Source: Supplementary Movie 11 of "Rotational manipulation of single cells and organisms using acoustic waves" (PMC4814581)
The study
The authors build a microfluidic chip in which air microbubbles are held in rectangular cavities in the channel sidewall. A piezoelectric transducer beside the channel makes the bubbles oscillate, which stirs the surrounding liquid and exerts forces on nearby objects. They test what this does to particles, cells and whole C. elegans, as a possible way of handling specimens for imaging.

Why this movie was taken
It tests short pulses of sound instead of continuous driving. One fourth-larval-stage (L4) C. elegans, anaesthetised with levamisole, lies in the channel next to several sidewall bubbles. The sound is about 73.9 kHz at 20 V peak-to-peak, in pulses ranging from 5 to 70 ms. Single panel, apparently transmitted light, with no fluorescent marker; the strain is not stated for this movie (probably wild type). The channel is described as 120 µm wide and 100 µm deep. Rotation experiments were done without external flow. Scale bar 50 µm; no clock is printed, and frame rate and pulse times are not given.

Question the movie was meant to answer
How, if at all, do the worm's orientation and position respond to sound pulses of different durations?

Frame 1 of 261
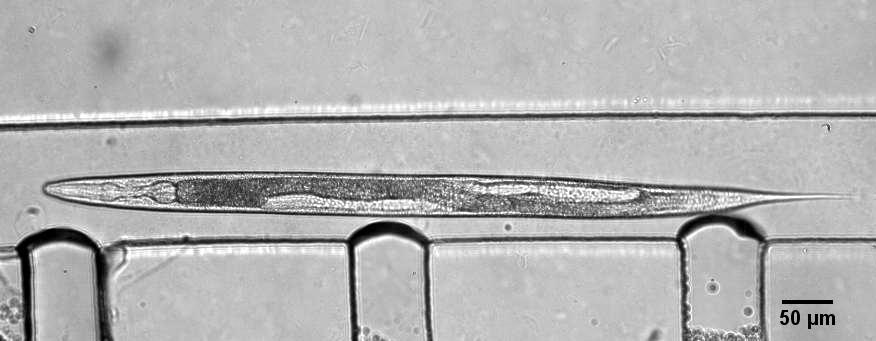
The animal is an L4 C. elegans, a flexible tube of cuticle, hypodermis and four longitudinal muscle quadrants kept taut by internal pressure. It normally swims by alternating dorsal and ventral contraction. Levamisole opens nicotinic acetylcholine receptors on body-wall muscle, holding it contracted and paralysed, so this worm lies almost straight along the channel, and later displacement should be mostly passive. Its thin, tapered tail suggests a hermaphrodite.

The anatomy serves as a built-in orientation marker. Behind the rounded pharyngeal terminal bulb, the intestine looks dark because its granules scatter light, while the gonad arms are clear. The anterior arm lies along the flank facing the bubbles and the posterior arm along the opposite flank. In hermaphrodites the anterior arm normally runs to the right of the gut and the posterior to the left, so we are probably looking at the dorsal or ventral face; the image alone does not safely say which.

Three air menisci bulge toward the head, midbody and tail. Oscillating bubbles can drive streaming and exert acoustic forces; the test is whether brief pulses turn or shift the worm, and whether duration sets how far. It now lies clear of the far wall with midbody and tail close to bubbles. One frame cannot show whether sound is on, but it gives the starting orientation.

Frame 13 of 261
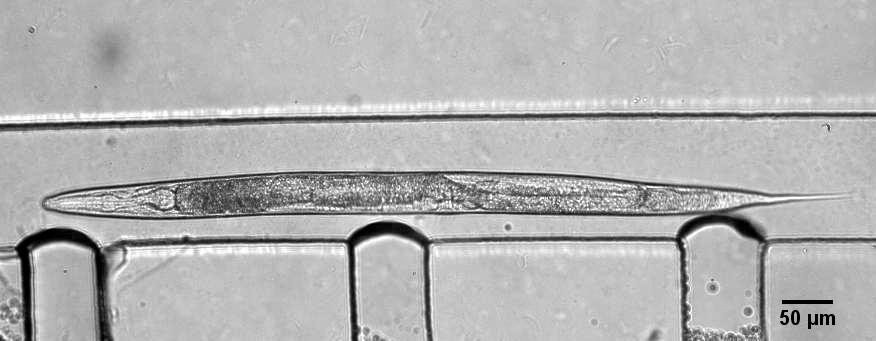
The paralysed worm is rolling about its long axis while staying in place along the channel. The roll is already under way at the first frames and never pauses: the anterior gonad arm narrows progressively into a sliver at the bubble-facing flank as granular intestine takes over the view, while clear posterior gonad comes to occupy more of the body width. Arms on opposite sides of the gut would shift together like this if the body turned as one unit, and the cuticle and pharynx stay sharp, so refocusing is an unlikely explanation.

Oscillating bubbles probably supply the torque through streaming. A speck of debris beside the head bubble circles about once every five frames, so a vortex is running there throughout, with none of the stops that separate pulses should leave. Swimming muscle is an unlikely cause, since it bends the body without readily twisting it.

The head also dips roughly 15 µm toward the bubbles, giving the body a gentle arch. Because C. elegans bends dorsoventrally, the roll may have brought an existing curve into view, which would fit a dorsal or ventral starting face turning toward lateral. Direct attraction of the head to the bubble remains possible.

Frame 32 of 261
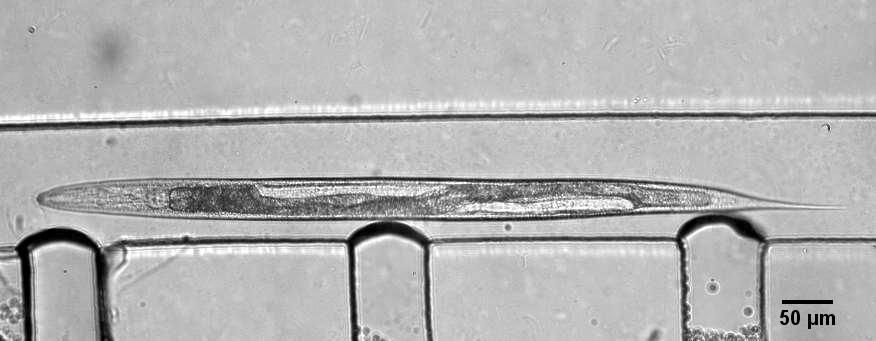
The worm has kept rolling in one direction and is now about half a turn from its starting orientation. The two gonad arms have exchanged flanks: the anterior arm vanishes behind granular intestine, then emerges along the flank away from the bubbles, while the posterior arm settles along the bubble-facing side. Both arms shift together, so the body turns as a nearly rigid unit, most obviously in the later part of the interval. It slides only a few micrometres headward.

Midway, a pale, folded structure lies at the bubble-facing edge of the midbody, probably the developing vulva and uterus. If so, the worm passed through a lateral view with its ventral side toward the bubbles. Normal gonad handedness would then make the starting face ventral and this one dorsal, unless the image is mirrored.

The arch has flattened and the head has softened in focus, as expected if a fixed dorsoventral curve now points along the viewing axis. This weakens head attraction as its cause. The roll still has no stop between frames, and debris beside the head bubble keeps circling every five frames or so, so the forcing looks continuous rather than pulsed.

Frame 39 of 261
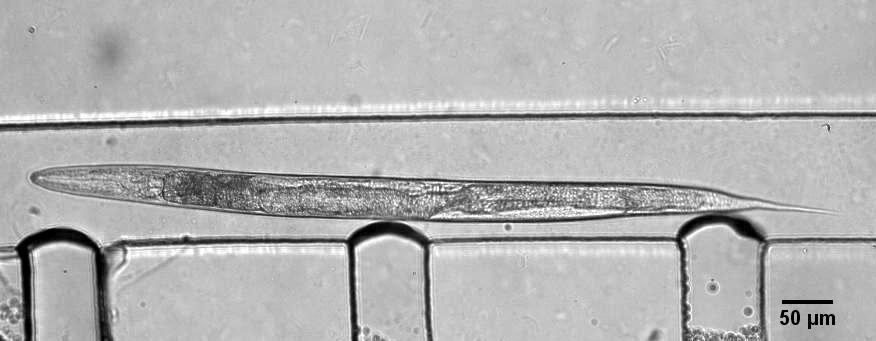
The worm keeps rolling past its half-turn, probably toward the opposite lateral view from the one it showed earlier. The anterior gonad arm thins and disappears along the flank away from the bubbles as granular intestine overlaps it, while the posterior arm narrows against the bubble-facing flank. The pharynx and intestine keep their relation, again as expected of one body turning rather than of muscle twisting it.

The head swings about 20 µm away from the bubbles while the tail barely moves, so the arch now bows toward the middle bubble, and the whole animal slides about 7 µm headward. Earlier the head dipped toward the bubbles. This reversal is what a fixed dorsoventral curve, probably held by contracted muscle, would do when carried around the long axis, and it further weakens steady head attraction. On the earlier tentative orientation, the head bends ventrally. A small whole-body tilt from streaming could add to the swing. The turn advances in every frame, with no step or rest that would mark separate pulses.

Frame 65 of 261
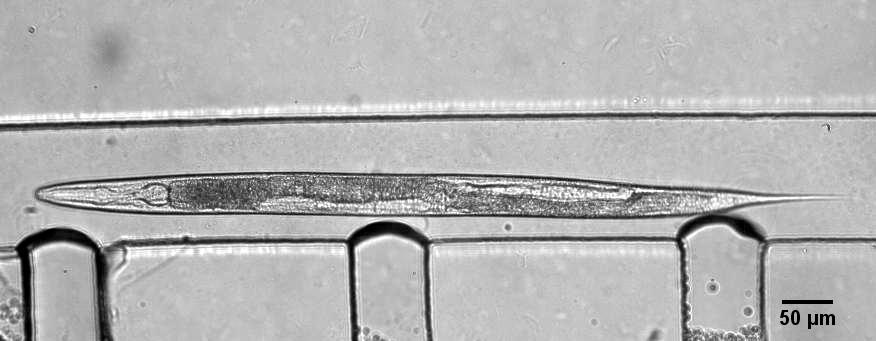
The worm has completed about one full turn around its long axis. The anterior gonad arm reappears from behind the intestine on the bubble-facing flank and the posterior arm on the opposite flank, restoring the starting arrangement near frame 62. By the end the anterior arm has narrowed again, so a second turn has begun.

Partway through, the pale, folded midbody structure appears at the edge away from the bubbles, opposite its earlier position. This strengthens its reading as the developing vulva and uterus, and places the ventral side away from the bubbles while the head arches farthest that way, supporting a fixed ventral bend. The head then swings back about 25 µm and the body looks straighter as the curve rotates toward the viewing axis.

The tail lifts and the animal slides roughly 10 µm tailward, undoing part of the headward slide of the previous half turn, so streaming probably adds a small tilt and shift to the torque. The paralysed body turns without visible twist and without a pause.

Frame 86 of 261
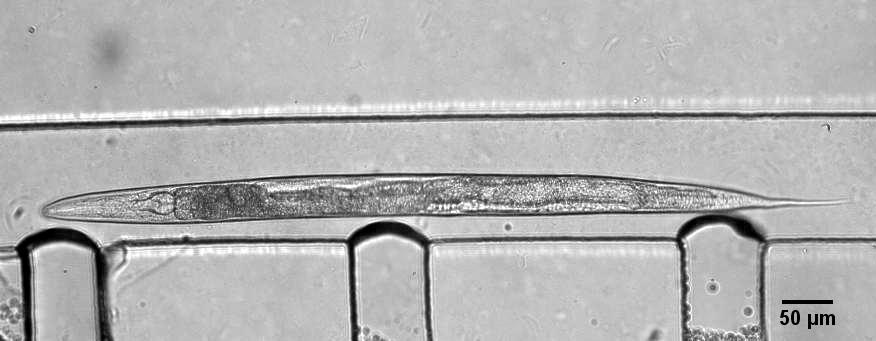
The worm is well into a second turn in the same direction, past the lateral view and heading toward the half-turn position. The anterior gonad arm again shrinks to a sliver against the bubble-facing flank, passes out of sight around granular intestine, and emerges along the opposite flank. The posterior arm crosses the other way and ends as a clear strip facing the bubbles. This repeats the first turn's sequence, so the torque keeps one sign and the body has no visible preferred resting angle.

The head dips about 15 µm toward the bubbles, much as it did at this stage of the first turn. That recurrence strongly supports a fixed, probably ventral, bend carried around by the roll rather than an active movement. The animal also drifts about 6 µm tailward, small compared with the change in orientation. The roll advances in every frame of the interval, and debris still circles beside the head bubble, so torque seems to be supplied without interruption.

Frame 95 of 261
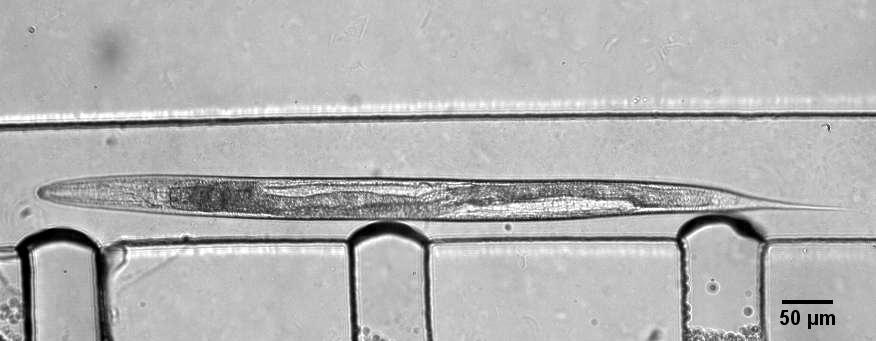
The worm rolls on in the same direction and reaches roughly the half-turn view again, about one and a half turns from its start. The anterior gonad arm broadens from a sliver into a wide clear band on the flank away from the bubbles, and the posterior arm widens along the bubble-facing flank. The intestine is now seen obliquely between them. Both arms change together, so the body still turns as one piece, and the view changes fastest in the first few frames, as the arms clear the gut.

The head rises about 15 µm away from the bubbles and the pharynx loses sharpness, as it did at this stage of the first turn. This recurrence is what a fixed, probably ventral, bend would do as it swings into the viewing axis. The midbody settles a few micrometres toward the middle bubble, and the animal slides about 4 µm headward, undoing most of its recent tailward drift. Position therefore wanders slightly while roll accumulates, probably because streaming mainly supplies axial torque.

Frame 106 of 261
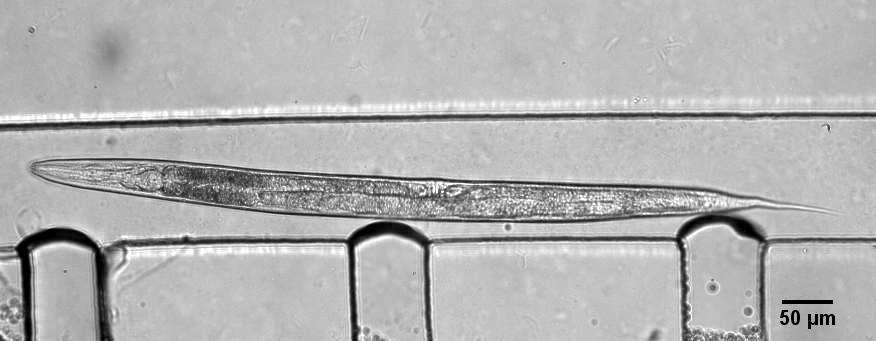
The worm rolls about another quarter turn in the same direction, reaching the lateral view with its ventral side away from the bubbles, roughly one and three-quarter turns from the start. The gonad arms shrink together: the anterior arm is lost from the flank away from the bubbles, and the posterior arm thins to nothing on the bubble-facing flank. The pale folds come up at the midbody edge away from the bubbles, as at this stage of the first turn, which further supports the developing L4 vulva. A thin bright line now parts the dark anterior intestine, as it does in the opposite lateral view but not from the dorsal or ventral face; it is probably the lumen.

The head swings about 25 µm away from the bubbles while the tail stays low, repeating the first turn's arch as the fixed ventral bend returns to the image plane. The animal also slides about 8 µm headward. The view changes less toward the end, as it did at the same angle in the first turn, so this slowing belongs to the lateral view itself, where the arms are hidden, and not to a pulse.

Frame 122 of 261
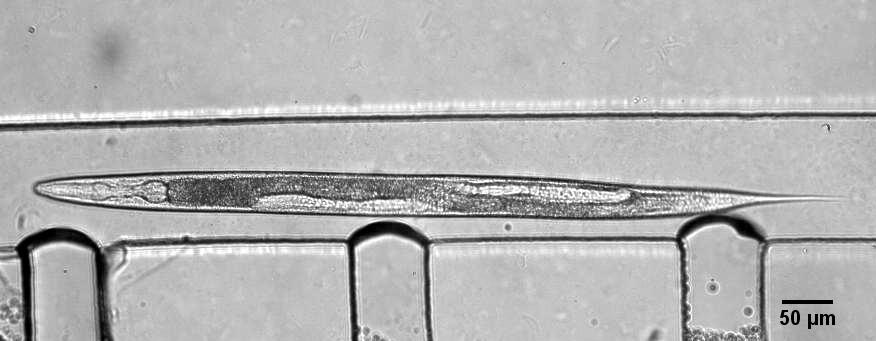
The worm completes about its second full turn, returning to the face it showed at the start. The anterior gonad arm emerges from behind the intestine along the bubble-facing flank, and the posterior arm clears a little later on the opposite flank, its rounded end toward the tail probably marking where the L4 arm bends back on itself. Meanwhile the pale vulval folds leave the midbody edge. After two turns the arms, intestine and pharynx keep their original relations, so the tissue has rolled as one body without visible lasting twist.

The head comes down roughly 20 µm toward the bubbles and the tail tip lifts about 13 µm, straightening the arch as the fixed, probably ventral, bend rotates toward the viewing axis. The worm slides only about 5 µm tailward. The anterior arm appears quickly, then the view changes more slowly. The same quick-then-slow change came at this angle one turn earlier, so it probably reflects how the gonad clears the gut in projection, or an angle-dependent torque, rather than a pulse that was switched on and off.

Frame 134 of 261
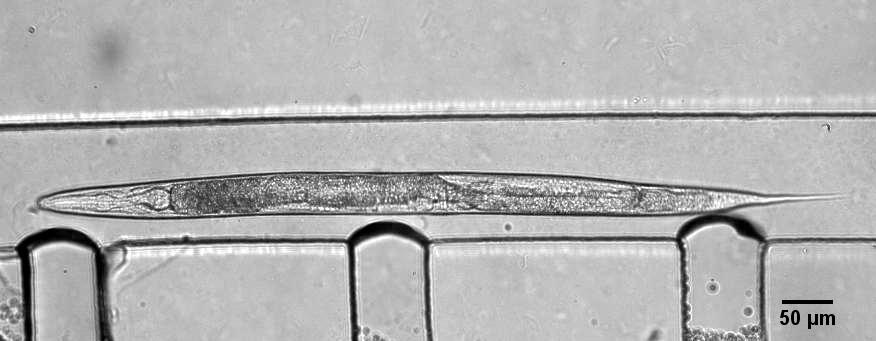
The worm has begun a third turn in the same direction, now perhaps an eighth to a quarter turn past its starting face. The anterior gonad arm thins steadily from the outset to a sliver at the bubble-facing flank as granular intestine covers it. Clear posterior gonad meanwhile spreads across more of the body width, its border with the darker midgut now sharp and oblique. This repeats the opening of the first turn, so the torque has not reversed and the paralysed body still rolls without visible twist.

The head dips about 15 µm toward the bubbles while the tail tip stays nearly level, as expected when the fixed, probably ventral, bend re-enters the image plane. The animal slides only a few micrometres tailward. Viscous drag should stop a body this small almost at once when the flow stops, and no frame shows it at rest. Together with debris that keeps circling beside the head bubble, this points to torque maintained throughout the interval.

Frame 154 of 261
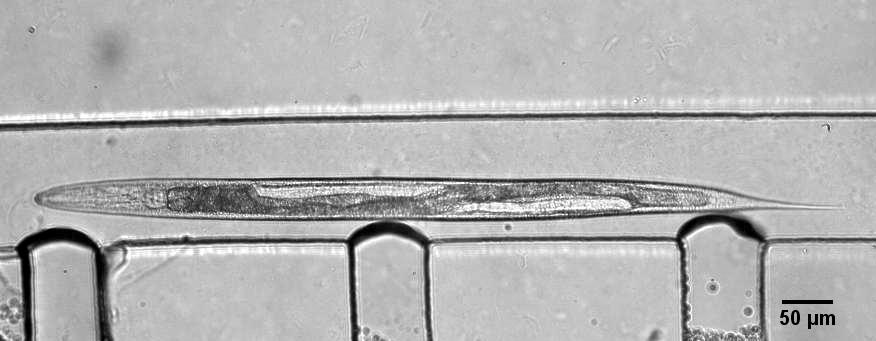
The worm rolls on through the lateral view with its ventral side toward the bubbles and ends near the half-turn face, about two and a half turns from its start. Midway, the pale folds of the probable L4 vulva and uterus sit at the bubble-facing midbody edge, as in the first turn. They change little for several frames before the anterior gonad arm emerges along the far flank and broadens, while the posterior arm clears on the bubble-facing flank. The same slow-then-fast change marked this angle in both earlier turns, so it probably reflects the way the organs overlap in projection, or an angle-dependent torque, rather than altered forcing.

The head dips about 5 µm further while the vulva faces the bubbles, then rises about 10 µm and softens in focus. Head bend and vulva again point the same way, strengthening the case for a fixed ventral curve. By the end, the midbody has settled roughly 5 µm toward the middle bubble and the tail tip about 10 µm toward the wall, with little slide along the channel. The organs still turn together, so roll accumulates with little net displacement.

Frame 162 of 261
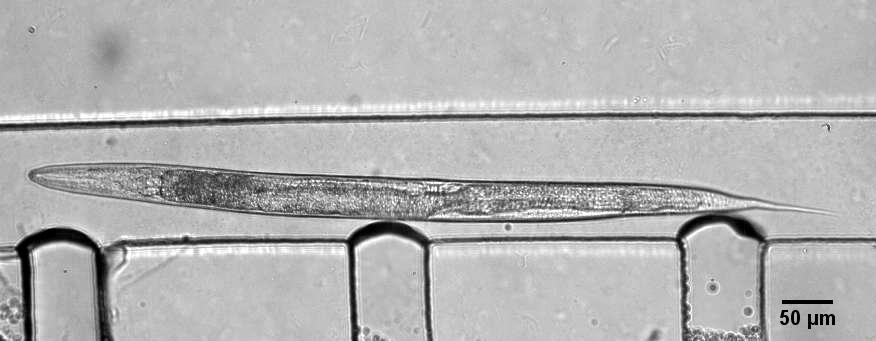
The worm rolls roughly another eighth to quarter turn in the same direction, approaching the lateral view with its ventral side away from the bubbles, about two and two-thirds turns from the start. Granular intestine covers the anterior gonad arm on the far flank from the first frames. The posterior arm thins more slowly to a sliver facing the bubbles, and the pale folds of the probable vulva emerge at the opposite midbody edge.

The head swings steadily about 25 µm away from the bubbles while the tail tip drops slightly, so the body bows toward the middle bubble, as the fixed ventral bend predicts for a third time. The animal slides about 7 µm headward.

The roll may not be quite even within a turn. In the first two turns the vulva took about 25 frames to pass from the bubble-facing edge over the far side to the opposite edge, and about 35 to come back across the viewer's side. The bent body possibly experiences more torque, or less drag from the nearby wall, on the faster half; the pattern repeats, so it needs no change in the sound.

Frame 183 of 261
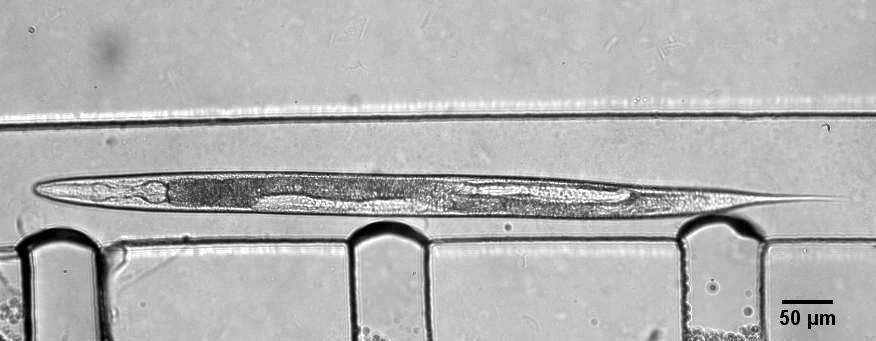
The worm completes about its third full turn in the same direction, returning to the face it showed at the start. Early on it is still in lateral view: the pale folds of the probable vulva stay at the edge away from the bubbles, and a bright line again parts the anterior intestine, as in earlier lateral views, supporting its reading as the gut lumen. The anterior gonad arm then emerges along the bubble-facing flank, followed by the clear posterior arm on the opposite flank. Intestine, gonad and pharynx keep their starting relations, so three turns have left no visible lasting twist.

The head first lifts several micrometres farther from the bubbles, then falls about 20 µm while the tail tip rises about 13 µm, straightening the body as the fixed ventral bend leaves the image plane. Net tailward slide is only about 5 to 10 µm. Roll therefore keeps accumulating while position returns nearly to baseline, probably under streaming torque that never lapses, since the turning does not pause.

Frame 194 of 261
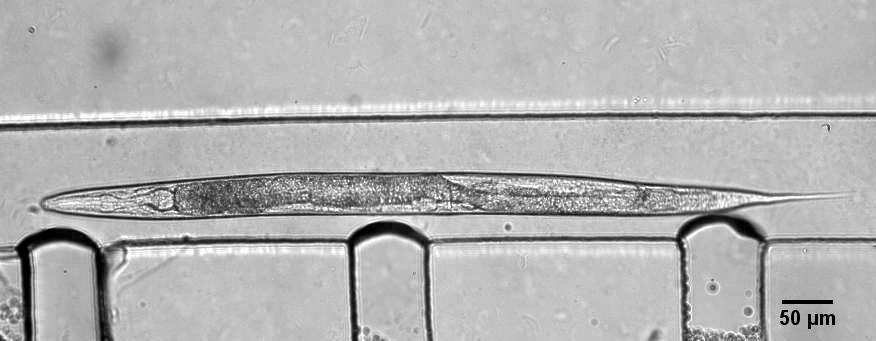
The worm begins a fourth turn in the same direction, probably moving an eighth to a quarter turn from its starting face. The anterior gonad arm shrinks to a sliver at the bubble-facing flank as granular intestine covers it, while clear posterior gonad spreads across the body behind a sharp, oblique border with the midgut. Most of this happens early, and the view changes less over the last few frames, as in earlier turns. The organs again shift together, without visible lasting twist.

The head dips about 15 to 20 µm toward the bubbles while the tail tip stays nearly level, as the fixed ventral bend predicts, and the animal slides about 7 µm tailward.

The starting face has returned near frames 62, 122 and 183, so each turn takes about 61 frames. That regularity, with no rest between frames, suggests steady torque from continuous driving; pulses of changing length should have left steps or drifting turn times.

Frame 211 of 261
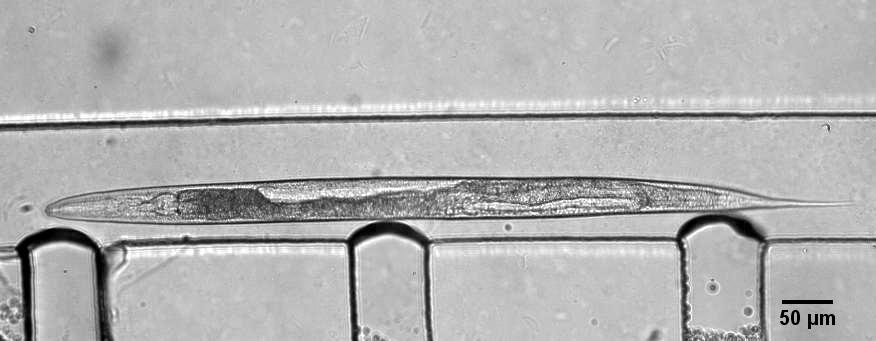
The worm rolls on through the lateral view with its ventral side toward the bubbles and approaches the half-turn face, nearly three and a half turns from its start. Granular intestine first hides the anterior gonad arm, while the pale vulval folds come up at the bubble-facing midbody edge. The arm then emerges along the far flank, broadening quickly in the last frames, while the posterior arm is still crossing toward the bubble-facing side.

This slow-then-fast sequence repeats that of the earlier turns at the same angle, as expected from angle-dependent torque or the way the organs overlap in projection.

Head, midbody and tail all settle roughly 2 to 7 µm toward the bubbles, with little slide along the channel. The head softens in focus as the fixed ventral bend turns toward the viewing axis, but its earlier rise has not yet begun, because the worm is a few frames short of the half-turn. It also rides slightly closer to the head bubble than at this angle in the earlier turns. Rolling continues without a break.

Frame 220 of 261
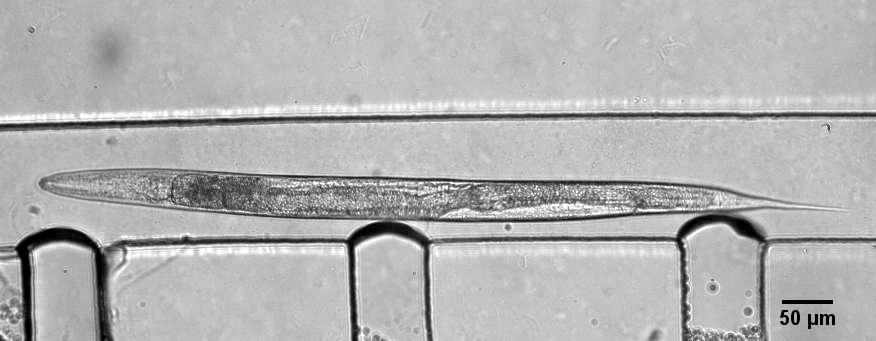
The worm rolls about an eighth of a turn or slightly more in the same direction, toward the lateral view with its ventral side away from the bubbles, just over three and a half turns from the start. The posterior gonad arm first widens and shifts from mid-body to the bubble-facing flank, giving the half-turn face near frame 215, then tapers. Granular intestine meanwhile reduces the broad anterior arm to a thin strip on the far flank.

The head swings about 25 to 30 µm away from the bubbles, the tail tip drops about 6 µm, and the worm slides about 5 µm headward. This fourth recurrence fits the fixed ventral bend returning to the image plane. The anterior gut also looks broader and paler, probably because its oval tube is now seen through a shallower depth.

This view follows its counterpart near frame 160 by about 60 frames, so the average roll rate remains similar, with no pause to mark a pulse.

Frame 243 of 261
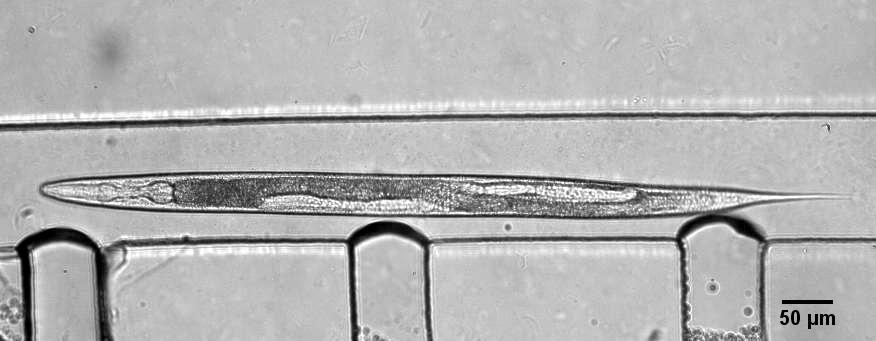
The worm completes about its fourth full turn in the same direction and returns to its starting face. It first passes through the lateral view with the ventral side away from the bubbles: the pale folds of the probable vulva lie at that edge, and a bright line again briefly parts the dark anterior intestine, further supporting the lumen reading. The anterior gonad arm then comes into view over the gut and settles at the bubble-facing flank, while the posterior arm clears on the opposite flank, its rounded end sharp near the tail.

The head rises roughly 15 µm further from the bubbles, then falls about 20 µm, while the tail tip lifts about 10 µm as the fixed ventral bend leaves the image plane. Net slide is only a few micrometres.

Starting-face returns near frames 62, 122, 183 and 243 keep the spacing close to 61 frames. Mean roll rate is therefore steady and the worm is never at rest, as continuous driving would produce; pulses of different length would be expected to turn it in separate steps.

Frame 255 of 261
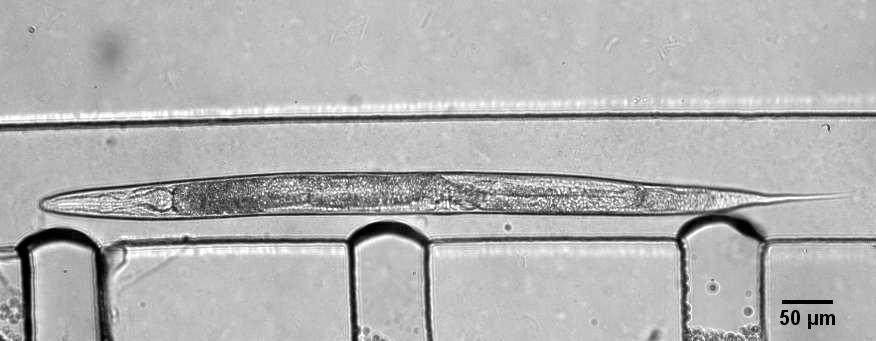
The worm starts a fifth turn in the same direction, rolling perhaps an eighth to a quarter turn past its starting face. Granular intestine progressively covers the anterior gonad arm from the first frames, leaving a sliver at the bubble-facing flank. The posterior arm meanwhile spreads across the body behind an oblique border with the midgut. Cuticle, gut and gonad again move together, without visible lasting twist.

The head dips about 15 to 20 µm toward the bubbles while the tail tip stays nearly level, as the fixed ventral bend re-enters the image plane. There is almost no slide along the channel.

The speck of debris beside the head bubble still circles about once every five frames, fading where its loop takes it out of focus and then returning. It has done so since the movie began, so local flow never stops, consistent with bubble streaming supplying the torque, though one particle cannot map the vortex that turns the body.

Similar views near frames 134 and 194 keep the period close to 60 frames. Orientation thus advances repeatably and without pause while position barely changes.

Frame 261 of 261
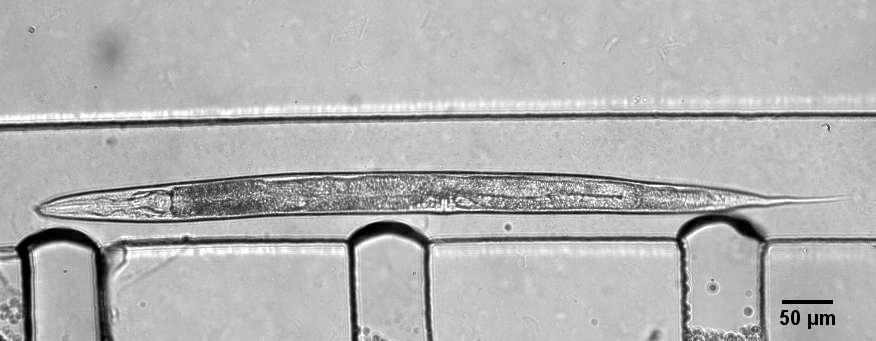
The worm rolls perhaps another eighth of a turn in the same direction and ends near the lateral view with its ventral side toward the bubbles, about four and a quarter turns from the start. The oblique gonad border on the midbody fades as granular intestine replaces the clear posterior arm. The pale folds of the probable vulva, with an oval pocket beside them that may be uterus, sharpen at the bubble-facing edge, and the bright line of the probable gut lumen returns. The advance is gradual, with no distinct step.

The head dips about 4 µm further, as the fixed ventral bend predicts, and the animal slides only about 3 µm headward. The debris beside the head bubble keeps circling, now passing close to the nose, so local flow persists to the end.

Over the movie, the paralysed body rolled one way as a unit, with little net displacement and no visible lasting twist, probably under streaming torque. The drive thus controls orientation far more than position, but with no pause and no change of turn time, nothing here tests the effect of pulse duration.

